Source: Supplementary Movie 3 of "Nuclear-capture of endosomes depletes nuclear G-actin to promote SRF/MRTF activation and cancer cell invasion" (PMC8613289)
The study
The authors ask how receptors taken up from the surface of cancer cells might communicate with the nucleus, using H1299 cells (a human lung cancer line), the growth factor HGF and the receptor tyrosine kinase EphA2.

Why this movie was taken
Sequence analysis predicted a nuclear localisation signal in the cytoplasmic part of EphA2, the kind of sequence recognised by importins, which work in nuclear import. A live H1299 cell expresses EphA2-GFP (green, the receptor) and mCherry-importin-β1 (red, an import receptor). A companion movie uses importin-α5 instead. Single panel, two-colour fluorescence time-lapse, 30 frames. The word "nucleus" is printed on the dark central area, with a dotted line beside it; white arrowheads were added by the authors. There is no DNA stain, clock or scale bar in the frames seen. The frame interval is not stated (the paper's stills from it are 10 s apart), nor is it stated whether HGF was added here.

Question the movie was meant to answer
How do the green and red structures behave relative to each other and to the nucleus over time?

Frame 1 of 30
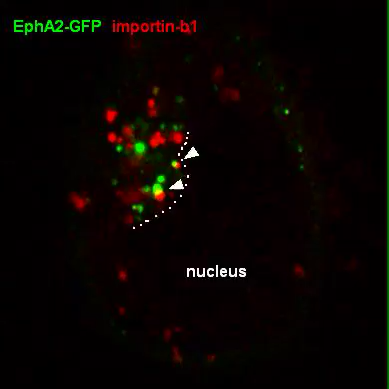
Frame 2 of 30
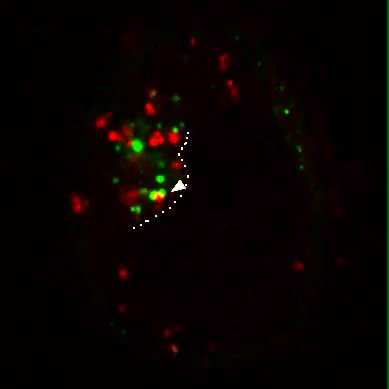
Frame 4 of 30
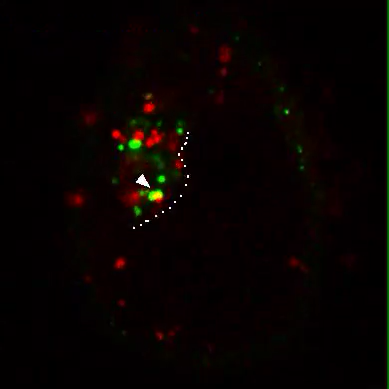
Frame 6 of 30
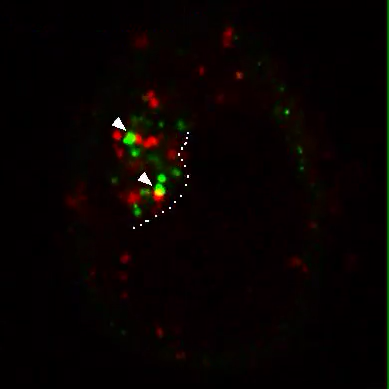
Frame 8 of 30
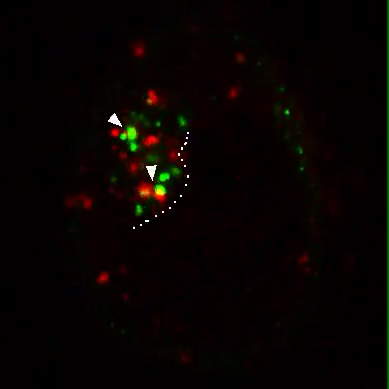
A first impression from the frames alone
Importin-β1 is mainly in bright cytoplasmic puncta, without a nuclear rim. Seen: the signal is dominated by discrete mobile puncta, many without EphA2, while the nucleus holds only faint diffuse signal and no clear rim. Established: importin-β1 is usually soluble and binds nuclear pores. Inference: the puncta could be importin on vesicles, overexpression aggregates, or acid-resistant mCherry left after lysosomal or autophagic uptake. The last would turn apparent receptor-carrier contact into receptor-lysosome contact, so it matters for the main question.

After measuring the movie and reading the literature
Red importin-β1 sits in dots, barely the nucleus
In one filmed cancer cell the tagged nuclear-import carrier importin-β1 shows up as bright moving dots in the cytoplasm with no clear ring around the nucleus, and because nobody has identified those dots, some apparent 'receptor meets carrier' contacts could be receptor meeting a waste compartment instead.

What the dots are is untested: no movie carries a lysosome marker, and I found no mCherry-only cell or endogenous importin-β1 staining. Absence of a nuclear rim is also unproven, because my rim-injection control failed at the dotted line, where the authors' annotation covers the border.

Seen, in one cell: bright red cytoplasmic dots in 30 of 30 frames, about 38 per frame, none in the tested nuclear area, with the nucleus only about 3 grey levels above background. A stricter threshold keeps 7-16 cluster dots in every frame and none in a nuclear control box. They move, and about 73% have no EphA2 spot within 6 pixels. This is unlike published importin-β1: diffuse with nuclear-envelope enrichment, or at the nuclear membrane of live neurons.

Two corrections are needed. The dots hold only about 38% of summed displayed red; dim haze holds the rest. And averaging reveals a weak ridge on the upper nuclear border, above cytoplasm in 27 of 30 frames. It lies near a possible compression-block edge and dots cross it, so it could be a dim rim or an artefact.

Are receptor and red dots associated? With a permissive threshold, proximity beats shuffled positions (0.27 v 0.15; 27 of 30 frames). With brighter spots only, it does not (0.13 v 0.12; 14 of 30). Arrowhead masking may hide contacts, so this neither proves nor disproves contact.

I checked whether other mCherry fusions show dots. Importin-α5 fills the nucleus and also has 14-25 juxtanuclear dots in 30 of 30 frames. Lifeact movie 4 has a cluster, but Lifeact movie 5 shows only faint patches in the four frames viewed, Rab17 is saturated, and the paper's perinuclear Lifeact signal responds to HGF, RhoG and the EphA2 NLS. That weakens a tag-wide artefact. mCherry is nevertheless known to survive, and be cut free, in lysosomes, so endolysosomal mCherry remains my leading inference at about 40%; real vesicular importin and aggregates or nucleoporin foci are near 25% each.

The source paper shows the pattern in Fig. 3g and calls the dots importin-positive structures; the passages and supplements searched do not identify them or mention the rim. Its co-immunoprecipitation and proximity labelling stand apart. The nearest paper opened reports importin puncta in axons, with importin-α5 comigrating with endolysosomes. What remains is a caution from one cell, not a discovery.

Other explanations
1) Genuine importin-β1 on endosomes or vesicles: about 25%. For: EphA2-importin co-IP (Fig. 3f); proximity above shuffled at the lower threshold, 27 of 30 frames; importin-α5 has dots too; importin-α5 comigrates with Rab7a/LysoTracker in axons (PMC11982482). Against: no excess proximity for bright spots (14 of 30 frames); about 73% of dots lack EphA2; crowding alone can raise proximity.
2) Overexpression aggregates or cytoplasmic FG-nucleoporin foci recruiting importin-β1: about 25%. For: mobile Nup62/KPNB1 foci are mentioned in PMC9733332; could also hold importin-α5. Against: no nucleoporin marker; nothing here tests it.
3) Display scale, focus or compression: about 50% that a dim rim exists but is hidden (separate from the cause of the dots); it does not explain the dots, present in 30 of 30 frames.
4) Steady GFP bleed-through: rejected, green-only spots are dark in red.
Remaining about 10%: other causes.

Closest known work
Nearest: PMC11982482 (opened): live neurons, mNG-importin-β1 at nuclear membrane, cell body and axon, punctate in axons; mCherry-importin-α5 nuclear; importin-α5 comigrates with Rab7a/LysoTracker. Same: importin puncta. Differs: neuron axons, rim present. Left as new: only that one H1299 cell shows the dots in the cell body with no clear rim. 
PMC9733332 (opened): full-length KPNB1 diffuse with nuclear-envelope enrichment; mentions mobile Nup62/KPNB1 foci, citing earlier work I did not open. PMC3931630 (opened): mCherry stays fluorescent in lysosomes and is released from fusions; no importin. PMC4728353 (opened): importin β at nuclear rim. PMC6721735 (opened): endosome/importin-β route of EGFR. PMC10308366 (not opened): nucleoporin foci.

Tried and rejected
Claim that three fusions share the dots: narrowed, because Lifeact dots may be actin and movie 5 lacks them. Claim of twofold excess proximity: withdrawn as general, because it vanishes for bright spots. For importin-α5 the excess is small (0.18 v 0.15, 20 of 30 frames). Lifeact counts at threshold 14 rejected as noise (mean 94); strict count used. Dotted-line rim test rejected as insensitive. Upper-border ridge left ambiguous. Bleed-through rejected. Searches for importin-β1 autophagy or importin foci found no direct report.

